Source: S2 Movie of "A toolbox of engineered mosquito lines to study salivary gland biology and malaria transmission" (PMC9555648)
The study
The authors build Anopheles coluzzii lines with fluorescent salivary glands and cross one (aapp-DsRed, DsRed in the distal-lateral gland lobes) with a pale-cuticle yellow(-) mutant, to image Plasmodium berghei sporozoites through the cuticle of live females.

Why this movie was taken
It is part of the test of live imaging in the thorax, near the salivary gland. Infected yellow(-)-aapp-DsRed females, about 17-21 days after infection, were glued legless under a coverslip without squeezing. Sporozoites constitutively express GFP (P. berghei Δp230p-GFP). Single panel, GFP channel, 63x (NA 1.4) objective, field just below the cuticle. The display appears inverted, so darker means more signal; gland DsRed can also show in this channel. The caption gives 2 min 30 s with 2 s between frames, but the file has 100 frames, so the exact interval is unsure. No clock, labels or scale bar are visible in the supplied frames.

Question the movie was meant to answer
What do individual sporozoites do over time in this region of a living mosquito?

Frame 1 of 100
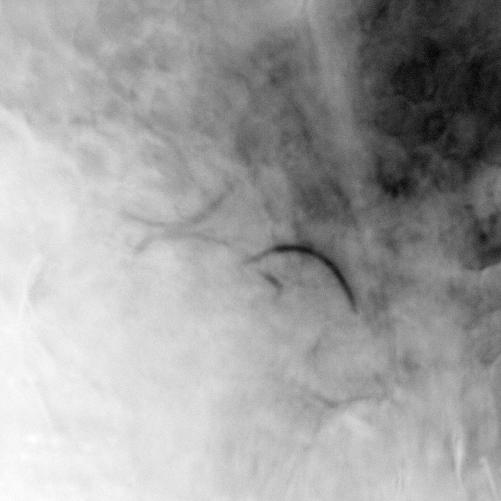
The movie follows *Plasmodium berghei* sporozoites, the stage that carries malaria from mosquito to mammal, inside a living female. Sporozoites leave oocysts on the midgut, travel in the haemolymph and invade the salivary glands, preferentially the distal lateral lobes, where they wait to be injected with saliva. From other work, they glide without changing shape much: an actin-myosin motor under the plasma membrane pulls surface adhesins such as TRAP rearward, and subpellicular microtubules hold the cell in a stiff crescent. The experiment asks whether parasites in the intact thorax drift, stay attached, flex or glide.

At the start, one sporozoite lies in the focal plane, its cytosolic GFP filling a smooth, slender crescent that is thinner and fainter at one end, which probably dips out of focus. A short GFP-like segment on its concave side may be a second parasite seen obliquely. The fainter arcs beside it, two of them nearly touching, could be sporozoites at other depths, but tracheoles or tissue folds remain possible. The dense, lumpy tissue nearby could be gland showing DsRed or autofluorescent fat body; its identity is unsettled. One frame cannot show whether the crescent is moving, or whether it is inside a gland, on tissue or in haemolymph.

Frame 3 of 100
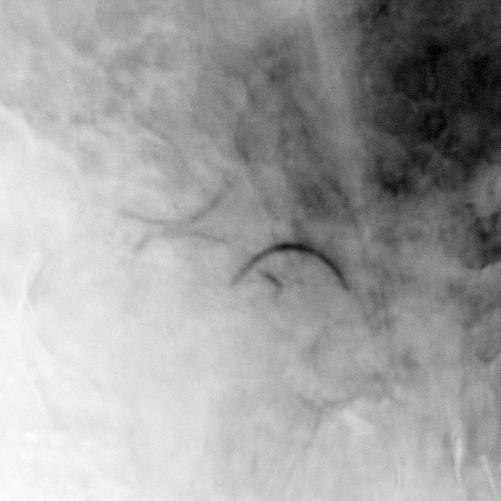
The GFP-filled sporozoite is gliding along its own curve, with its formerly thin, faint end in front. The leading end advances around the arc while the rear end withdraws by about the same amount, roughly a sixth of a body length in all, more of it in the second step. The crown of the crescent stays nearly in place as the body slides through it. Flexing would move one end more than the other, and drift or tissue motion should carry the cell sideways or shift its neighbours, but those hold still.

Matched movement at both ends suggests active traction on a surface, probably the actin-myosin motor pulling on engaged adhesins, with the curved cell body setting a circular path. The leading half now shows more GFP signal, so it has probably levelled into focus. The short segment and faint arcs do not travel: they are either resting parasites or host structures. The surface beneath the glider remains unidentified.

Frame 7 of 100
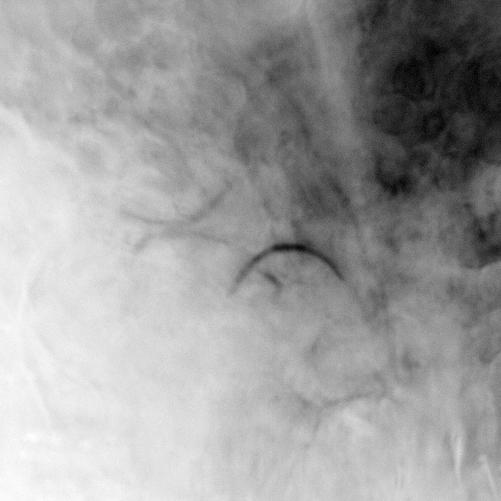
The sporozoite pauses and then slides a little farther in the direction it first took. It holds through frame 5. By frame 7 the leading tip has advanced about another twentieth of a body length along the arc, and the rear tip has withdrawn by slightly more. The crown stays in place again and the neighbouring arcs hold still, so neither tissue movement nor simple bending explains the shift.

Two slides the same way with a hold between them look like stick-slip gliding: tension builds against contacts that then let go. In culture, sporozoites move by this kind of continuous cycle of adhesion and release at different parts of the cell (PMC8557484). That is probably what happens here, although a brief obstacle or an intermittent motor could also cause the hold. The path so far is only about a fifth of a body length, so a sustained circular run is still unproven. The withdrawing half looks thinner again, so it has probably tilted out of focus.

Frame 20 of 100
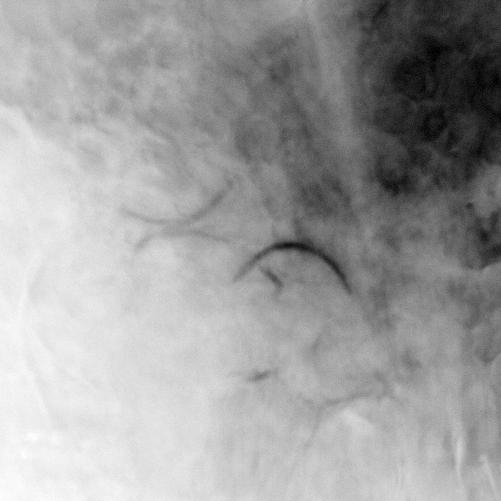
The sporozoite now reverses for the first time and then stalls. Between frames 9 and 11 it slides back along its own arc by about 6% of a body length, the former rear tip advancing and the former leading tip withdrawing, and then it holds nearly still through frame 20. This undoes only the last small advance, so the cell sits again about where it paused at frame 3. Back-and-forth movement over a single adhesion point, called patch gliding, is known from sporozoites taken from haemolymph (PMC8557484). That may be starting here, but a single short reversal could equally be elastic recoil after a front contact let go, or backing away from an obstacle. The advancing half again gains GFP signal, as if the arc is tilted in depth.

A short GFP-like body appears by frame 18, well inside the concave side of the glider, and is stronger by frame 20. It is probably another sporozoite entering the focal plane, by gliding or carried in haemolymph; two sightings cannot separate these. The paired faint arcs now look smoother and sporozoite-sized, which favours resting parasites, but they still do not travel.

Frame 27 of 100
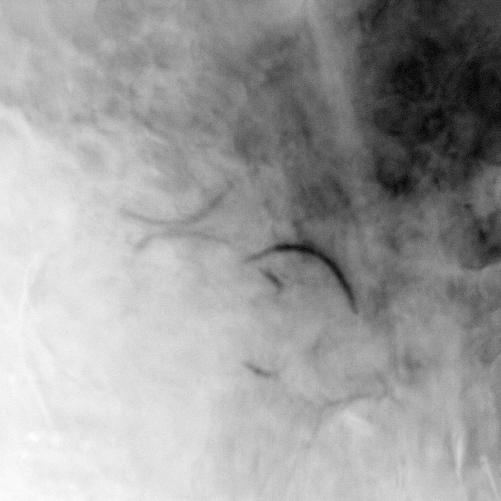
The sporozoite holds still, then slips back in a single step to the position it started from. It does not move through frame 24. At frame 25 the tip nearer the lumpy tissue has advanced about an eighth of a body length and the opposite tip has withdrawn by about as much, and both tips now lie where they lay at frame 1. The movement so far is one out-and-back excursion, made in two steps each way along the same curved track. A return to the same place fits patch gliding over one lasting contact, but it fits elastic recoil toward a tether just as well; an obstacle at the end that led first is also possible. The withdrawing half turns thin and faint and the trailing half looks straighter, as at the start, so the cell probably lies again at its first tilt.

The short body on its concave side is gone in frames 21–22, then reappears from frame 23 at nearly the same spot, slanted the other way. If it is one parasite, staying local while reorienting argues against free carriage in haemolymph; it may be circling through the focal plane or swinging from an attached end. The paired arcs and the near segment remain still.

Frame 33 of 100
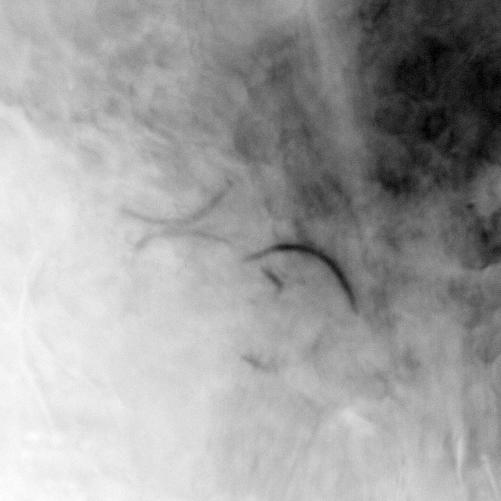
The sporozoite stays stalled: its crown and both tips keep their places to within about 2% of a body length through frame 33, extending the hold that began at frame 25 to about 12–16 s, given the uncertain interval. It has spent most of the movie waiting between brief slips. Probably its adhesins remain bound to the surface and are not being released in sequence, so the motor cannot turn force into net travel. A stall alone cannot separate this from an idle motor or an obstacle.

The short body on its concave side changes most. It looks longer and flatter in frame 28, shortens again over the next frames, and is faint and blurred by frame 33. Its end nearer the glider's arc stays roughly in place while the other end varies more, as in waving, when a sporozoite attaches at one end and moves the rest of its body (PMC8557484). A steeply tilted cell carried slightly up and down by tissue would look similar, and a thin hooked line in nearby tissue, probably a tracheole or fold, drops out of focus within one frame at 33. Local depth movement is therefore a real alternative. The paired arcs and near segment remain still.

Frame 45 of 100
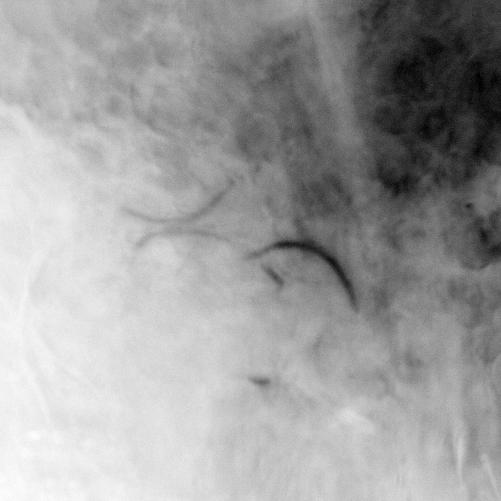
The second, short sporozoite changes profile close to one spot, while the crescent-shaped one remains stalled. Around frames 36–39 the short body mostly shows a longer, flatter profile, its far end reaching away from the crescent. By frame 41 it is short again and has shifted about an eighth of a sporozoite length farther from the crescent, then it creeps back partway and sharpens by frame 45. The end nearer the crescent's arc moves too, so the earlier idea of one end pinned in place is weakened. What is visible is probably the in-focus slice of a steeply tilted, curved cell. Staying local since frame 18 still argues against free drift in haemolymph.

The cause of these shifts is open. The sideways jolt of the whole field at frame 40 is under 1% of a body length, far smaller than the short body's shift. Yet a slight depth movement of the tissue would slide the focal plane along a tilted cell and make its visible slice jump, so active waving and passive tilting both remain possible.

The crescent has now held since frame 25, roughly 30–40 s. Firm adhesion without turnover, an idle motor or an obstacle could all explain the stall.

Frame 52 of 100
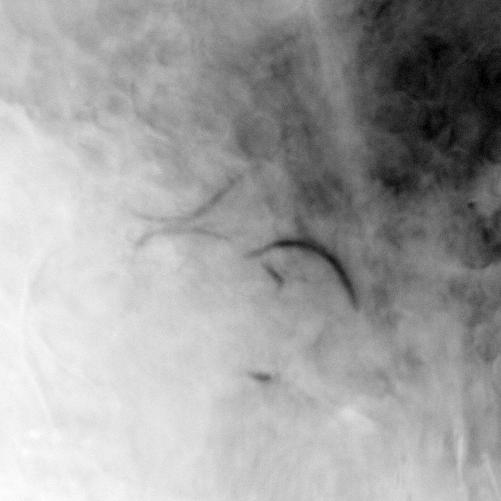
One of the paired faint arcs now seems to be a living sporozoite. By frame 52 the arc nearer the lumpy tissue has extended its tip toward that tissue, and its far tip has faded and withdrawn by less than a tenth of a body length, nearly all of it in the last step. Its partner keeps its place, so a whole-field shift does not explain this. If it is gliding, the earlier reading of both arcs as still needs correcting. The lumpy tissue also changes slightly in focus at the end, however, so a tilt of the arc could mimic a small slide; continued travel would settle it.

The short sporozoite shifts away from the crescent in frames 47–49 and returns past its starting place by frame 52. It does not drift off, but its small shifts go with very slight changes in the partner arc and the crescent. Part of this motion is therefore probably tissue carrying a tilted cell through the focal plane, on top of any active waving. The crescent remains stalled, now for roughly 40–55 s, so sporozoites in the same tissue behave differently at the same time.

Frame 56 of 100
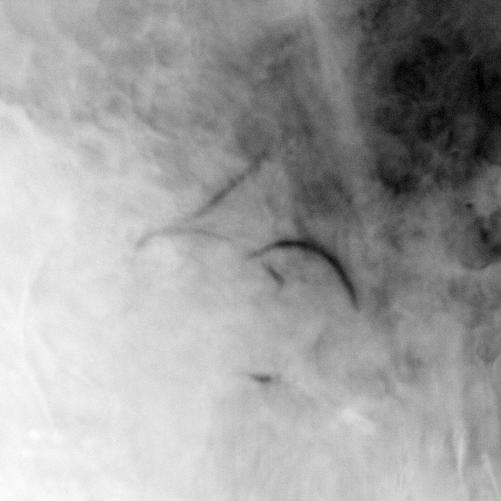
The arc nearer the lumpy tissue is a gliding sporozoite: it keeps travelling the same way through every frame from 52 to 56. Its front tip advances about a quarter of a body length, to the edge of a rounded, cell-like structure, while its faint rear clears the partner arc. The partner and the crescent hold their places, so the small focus changes in the tissue cannot explain the travel. This corrects the early reading of this arc as resting, and rules out a tracheole or fold.

The rear withdraws farther than the front advances and the visible body becomes nearly straight, so the cell is probably tilting in depth or bending to follow tissue; real shortening is unlikely. Sustained one-way travel suggests its adhesions are being released as new ones form, unlike in the stalled crescent. Whether it passes over, under or into the rounded structure cannot be told. The short sporozoite has paused.

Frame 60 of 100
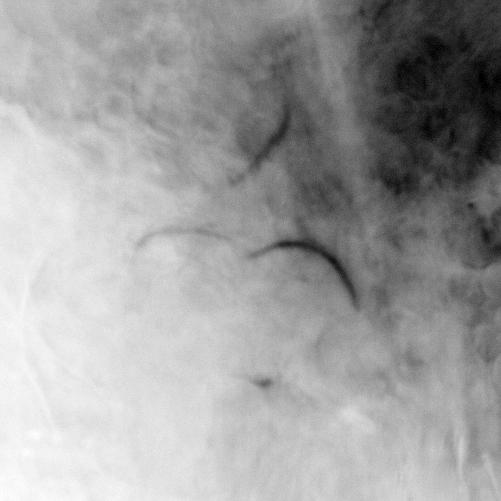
The gliding sporozoite keeps travelling one way and now steers along the rim of the rounded, cell-like structure. From frame 56 to 60 both ends move by nearly the same amount, roughly 0.4 of a body length, in every step and without reversal. Such matched advance fits continuous motor traction with adhesions released behind as new ones form. The rounded structure stays visible on the cell's inner side as the front curves around it, which favours passage along or over its edge rather than entry. The bend may come from the cell's own curvature, from contact with the structure, or both. The front half gains GFP signal while the rear stays faint, so the body probably lies tilted.

The short segment close to the crescent's concave side, still since the first frame, halves in signal at frame 59, losing first the end nearer the crescent, and is gone by frame 60. The crescent and the partner arc do not change focus with it, so this is a local event. It is probably a steeply tilted sporozoite that moved out of the focal plane, though shifting host tissue is not excluded. The short body farther out stays in view. The crescent, stalled for roughly 50–70 s, and the paired arc left behind stay put.

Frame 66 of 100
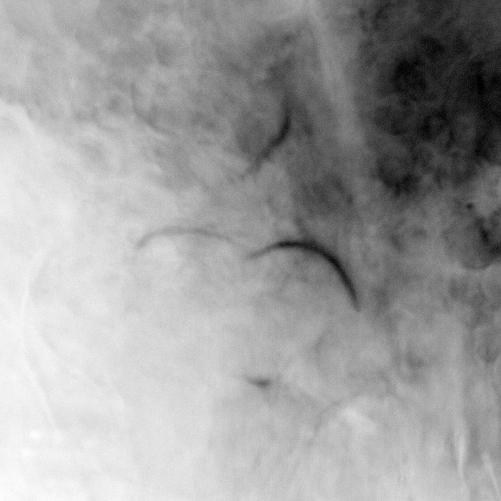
The sustained glider at the rounded, cell-like structure has nearly stopped. Its front stays hooked along the rim through frame 66, while its faint rear withdraws by only about a tenth of a body length, mostly at the start, compared with about 0.4 over the previous, shorter interval. Without a matching advance in front, this could be a small slide into depth, a tilt, or the body bending more tightly around the structure. The front adhesions may have stopped turning over, or the cell may be blocked; a gliding parasite can therefore pause without losing its place.

Beyond the outer short body, a thin, hooked line returns to view, its lower limb by frame 64 and its bend by frame 66. It follows the same course as the line seen there before it dropped out at frame 33, so it is probably a host structure such as a tracheole or fold brought back into focus by local tissue movement. A parasite retracing an identical path is possible but less likely. The crescent and paired arc hold still, the near segment does not return, and the outer short body changes profile only slightly.

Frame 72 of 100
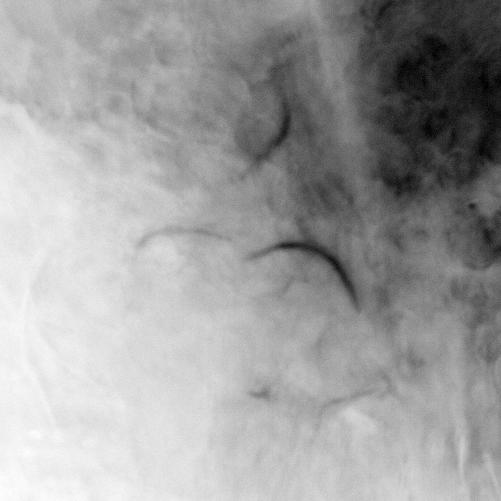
The glider at the rounded structure is now held there: its front stays along the rim and its faint rear no longer withdraws much, so its sustained run has become a pause. Its adhesions probably remain bound without turning over, or the structure blocks it. The crescent is still stalled, and the paired arc does not move.

The outer short body shifts back and forth by about a tenth of a body length. It is sharper and nearer the crescent in frames 67 and 71, and farther away and fainter in 70 and 72, where it also slants the other way. A thin branching line by the crescent, probably host tissue such as a tracheole, shows best in the frames when the short body is farther away. The two change together, which suggests that a small depth movement of the tissue slides the focal plane along a tilted parasite. Still neighbours in the plane therefore do not show that the short cell is moving by itself.

The thin hooked line farther out has sharpened along its upper limb without leaving its course, as expected of host tissue settling back into focus rather than a gliding sporozoite.

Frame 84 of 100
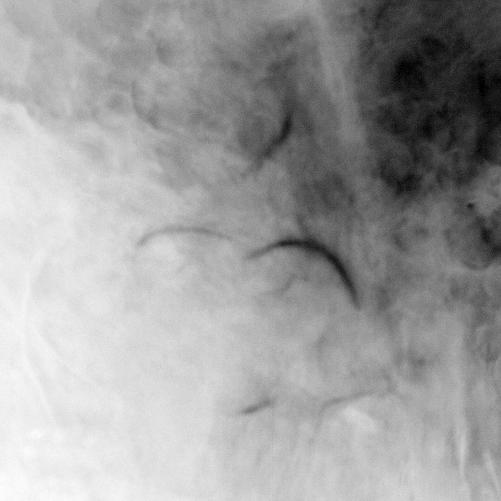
The crescent makes one brief slip in an otherwise long hold. At frame 77 its tip farther from the lumpy tissue extends by about 7% of a body length, the other tip withdraws by about 3%, and by frame 78 both are back. The short body and the neighbouring arc do not jump with it, so this looks like the cell's own movement: probably a momentary motor pull against a lasting contact, followed by recoil. A cell that can still slip and return, and that keeps its GFP after roughly 90–120 s at this site, is probably alive and held rather than lysed.

The outer short body still works around one spot. It shifts toward the crescent by frame 74, moves back by frame 76, flattens again at frame 80, then ends slanted and slightly less than a tenth of a body length farther away than at frame 72. Its end nearer the crescent moves little after frame 76 while the other end varies, as in a cell waving from one attached end. But the branching line nearer the crescent still fades and sharpens with these shifts, so tissue movement through the focal plane probably contributes. The thin hooked line stays in place and is probably a tracheole or fold.

The parasite at the rounded structure stays put, but its front fades by frame 84. Nearby tissue changes focus too, so the fading need not mean entry into a cell.

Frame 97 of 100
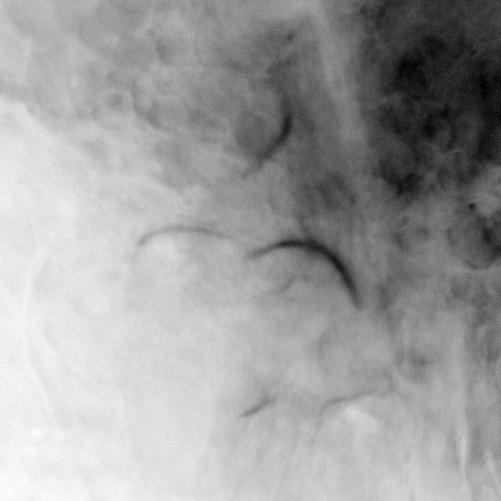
The sporozoites end the movie mostly arrested, with only the short one still changing. The crescent keeps its place, so it has now stayed at this site since frame 25, roughly 110–145 s, apart from its one-frame slip at 77. The parasite at the rounded, cell-like structure has not resumed its run either. Its front is slightly clearer again alongside the rim, which supports a focus change rather than cell entry as the cause of the earlier fading.

The short body pivots about its end nearer the crescent: that end stays within a few percent of a body length while the far end swings toward the crescent at frame 86, back by frame 88, and to its steepest slant at frame 94. This resembles waving, in which sporozoites attach at one end and move the body around (PMC8557484). Slight changes in the branching line and the crescent accompany its steps, so passive tilting with the tissue probably adds to the motion and could explain all of it.

Across the movie, the parasites show a brief out-and-back slide, a sustained one-way run that stopped, and local changes in a tilted cell. Having seen the first two glide, I favour adhesion that fails to turn over, or a motor switched off, over loss of viability, but nothing here reports adhesion or motor activity.

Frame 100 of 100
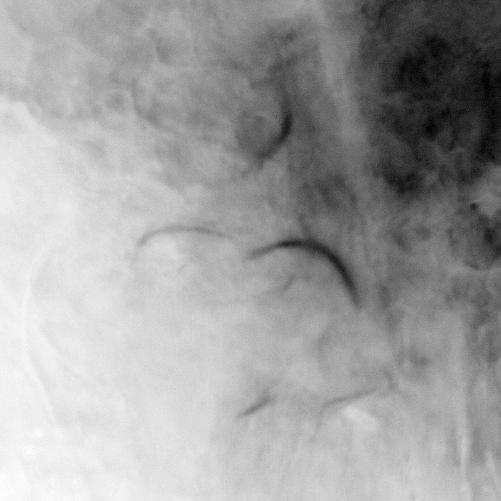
The sporozoites stay arrested to the last frame. The crescent keeps both tips and its crown in place, so it has stayed at this site for about 110–150 s since frame 25, broken only by the one-frame slip at 77, and the paired arc does not travel.

The parasite beside the rounded, cell-like structure hugs the rim a little more closely by frame 100, and its straight, faint rear is less visible. The nearby lumpy tissue and the rim change focus in the same frames, so this is more likely a small depth shift than renewed gliding. The rim remains visible beside the parasite, which still gives no sign of entry. The short body looks slightly longer at the end, within the range of its earlier shifts.

Parasites that glided earlier can therefore stay in place for about a minute or more in living tissue, probably on adhesions that are not turning over. Whether they rest on gland, on other tissue or in a haemolymph space remains unresolved.

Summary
*Plasmodium berghei* sporozoites probably glide by using actin-myosin to pull surface adhesins rearward; net travel requires releasing old contacts as new ones form. Times assume 1.5–2 s per frame. The crescent-shaped parasite made one out-and-back slide along its own arc: out in two steps (frames 1–3 and 5–7), back in two (9–11 and 24–25, about 36–48 s). It returned to its starting position and stayed there to the end, apart from a one-frame slip at 77. A short GFP-like body, probably a tilted sporozoite, appeared by frame 18 (about 26–34 s) and kept changing slant around one spot, out of focus at 21–22. From about frame 51 to 61 (roughly 75–120 s), one of the paired arcs proved to be a parasite that travelled one way and bent around a rounded, cell-like structure, then stayed there. Its partner never travelled. A short segment near the crescent held still through frame 58, then vanished by 60 without a matching focus change in the crescent; it was probably a parasite leaving the focal plane. A thin hooked line farther out, lost at 33 and back from 64 on the same course, is probably host tissue.

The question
The movie answers this partly. Individual sporozoites slide out and back locally (1–25), glide one way (about 51–61), or remain in place for a minute or more (the crescent, 25–100). They can switch: both parasites that glided later stopped. Still neighbours during frames 52–60 show that the sustained run was the parasite's own travel. The short body's shifts are less certain: they resemble waving from one attached end, but go with slight focus changes in the branching tissue line, partner arc and crescent, so tissue movement may cause some or all of them. The movie does not show gland entry, nor whether the parasites lie on gland, other tissue or in haemolymph. Few cells, one focal plane and an uncertain interval prevent firm frequencies or speeds, and the mechanism of stopping is not reported.

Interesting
1. The glider follows a host-cell-like rim (56–72). Its turn continues in the direction of its own curvature, so the structure may capture parasites whose shape fits it. The path is clear; guidance is tentative. Volumetric imaging with a membrane label, and obstacles of different curvature in vitro, would test this.

2. The crescent slides out, returns to within about 2% of a body length of its start, and later repeats a brief slip the same way (77). A persistent adhesion could tether it, as in patch gliding, described for haemolymph sporozoites (PMC8557484), or it could recoil elastically. The return is secure; the cause is a guess, since one full excursion cannot separate these from an obstacle. Traction-force or reflection-interference imaging in vitro, and adhesin mutants in vivo, could.

3. The glider covers about 0.65 body length in frames 52–60. Assuming a 10–12 µm cell, that is roughly 0.4–0.7 µm/s, below the average 1–2 µm/s on glass (PMC12884444). Tissue may slow gliding, or travel in depth may be missed; confidence is low. Calibrated, time-stamped 3D tracking of many parasites would test it.

